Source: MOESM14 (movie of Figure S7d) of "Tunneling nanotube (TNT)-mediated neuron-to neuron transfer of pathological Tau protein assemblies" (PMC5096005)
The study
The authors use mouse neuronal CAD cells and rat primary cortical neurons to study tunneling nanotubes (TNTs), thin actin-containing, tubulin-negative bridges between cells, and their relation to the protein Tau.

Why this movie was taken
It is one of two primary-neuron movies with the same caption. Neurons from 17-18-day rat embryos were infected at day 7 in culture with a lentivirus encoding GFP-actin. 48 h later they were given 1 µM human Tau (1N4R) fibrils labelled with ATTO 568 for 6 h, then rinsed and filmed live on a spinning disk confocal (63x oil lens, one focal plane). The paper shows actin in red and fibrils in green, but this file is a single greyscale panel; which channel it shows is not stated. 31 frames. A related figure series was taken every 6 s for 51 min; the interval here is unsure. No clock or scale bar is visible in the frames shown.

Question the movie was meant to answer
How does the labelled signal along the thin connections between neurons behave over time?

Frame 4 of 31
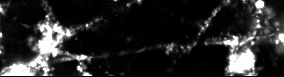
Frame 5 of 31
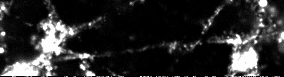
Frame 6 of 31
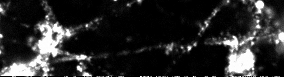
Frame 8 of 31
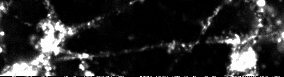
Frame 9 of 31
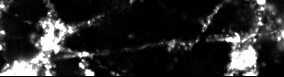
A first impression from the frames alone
One Tau-fibril bead makes a one-way, two-speed journey with a long pause at the midway cluster. Seen: fixed deposits brighten in order along the process. The apparent bead advances in short steps up to the cluster (about frames 5-11), stays there (about 11-14), then takes several-fold longer steps through the sparsely labelled stretch (about 15-23). Established: cargo on motors runs and pauses. Inference: the cluster may be a physical obstacle, a change of track (for example a neurite-to-bridge junction) or a place where a motor engages, because speed changes across it and not only during the pause. Identity is inferred where the bead is hidden in the cluster, faint in frames 21-22, or lost in the root cluster.

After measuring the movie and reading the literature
Tau speck crosses between neurons, pausing once midway
In one recording, one fluorescent Tau speck travels one way along a thin link between two neurons and stands still for about four frames midway; the authors already tracked this speck, and neither a several-fold speed change nor an effect of nearby actin-rich bodies could be shown.

What counts against the claim comes first. The reader proposed that a Tau-fibril bead moves slowly to a midway cluster, waits, and then travels several-fold faster, so that the cluster marks an obstacle or a change of track. Three tests were needed: a speed break at the cluster, an association of slowing with something at that place, and a repeat. None came out in favour. Moving steps rise only from 8.3 to 11.3 px per frame, and two-line fits keep improving as the break is moved past the cluster. Round actin-rich bodies do sit beside the stop, but sliding the actin profile along the path gives p=0.20: 5 of 7 steps beginning at bright actin are slow, as are 4 of 10 elsewhere, and two of the bead's faster steps begin in the same zone. In the one independent recording, from CAD cells, the bead moves nearly steadily with no comparable stop.

What remains is real but small. After correcting the jitter between frames, 1 of 1 tracked bead moves leftward along the link. The best moving path scores 147.8, against 83.2 in reverse and at most 111.8 in 500 shuffles. The bead stands still at x=177-178 in frames 11-14 and reappears at 162 and 153. It slows again near x=149-145 before its longest steps. The second half of the track passes its shuffle test only narrowly, frame 6 holds two spots, and frames 21-22 are nearly blank.

Timing is also uncertain. Circles in Fig. 6b, matched by hand, imply uneven intervals averaging about 9.6 s rather than 6 s, so large single-frame jumps may be time gaps.

The source paper already follows this bead: eight circled positions in Fig. 6b and the authors' own track in MOESM15. The marker there is held in frames 11-14, but held markers are weak evidence, because the CAD track holds them while the pixels move. The passages read mention no pause, and the kymograph S7f could not be displayed. Pausing of other cargo at actin patches is established in dendrites (PMC6669925).

Seen: one one-way journey with one stop. Untested: cause, motor, cytoskeletal track, and whether the link is a nanotube or a neurite. The best reading is ordinary run-and-pause transport of one bead that the authors had already tracked; the two-speed and obstacle readings should be dropped unless true frame times and more beads become available.

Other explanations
(1) Change of track or motor at the cluster: for, mean speed 1.9x higher after; against, moving-step ratio 1.4, slow bout beyond, fits favour a later break. About 12%. (2) Uneven timing or dropped frames: for, Fig. 6b circles matched by hand to my positions imply uneven intervals averaging about 9.6 s against 6 s in the caption; against, hand-read circles. About 35% as a contributor to the jumps; it does not remove the stop. (3) Two or more beads exchanged in the cluster: for, fixed deposits there and a 14.6 px jump at 14-15; against, the spot at 177 vanishes as 162 appears. About 15%. (4) Barrier or tether at the round actin-rich bodies: for, the stop lies within 4 px of actin level 245; against, circular-shift p=0.20 and two fast steps from the same zone. About 15%. (5) Flicker, drift or focus for the whole track: rejected, under 5%.

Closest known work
PMC5096005 (source, opened by passages and figures): same bead, same direction, drawn track; does not describe the stop in the passages read. PMC6669925 (opened, passages): lysosomes and KIF17-coupled peroxisomes pause at dendritic F-actin patches, with statistics and actin/myosin perturbation; different cargo and structure, and my single bead does not show that association. PMC9336677 (opened by word search): TNT review, no Tau speed passage found. PMC12937800 (abstract opening only): pause-and-run of vesicles is general. Left as new: only the description of one four-frame stop in one already-tracked bead.

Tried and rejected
Whole-track drift, flicker or focus artefact. Slope break at the cluster. Actin bodies as the cause of slowing: circular-shift test p=0.20. Repeat in CAD cells: a real bead, p=0.003 against shuffles, but the reversed path also scores high (200.5 vs 213.8 forward, above the shuffled maximum 185.8), so that score does not prove direction there; the kymograph is nearly steady. My earlier statement that the CAD track is stop-and-go rested on held markers and is withdrawn. Absolute speed: about 7.8 µm/min overall, legs 2.6-22, from hand-read Fig. 6b circles and scale bar, above the reported 2.83; a lead only. Could not be run: even-interval retiming, tubulin marker, motor or actin inhibition, Fig. S7f.

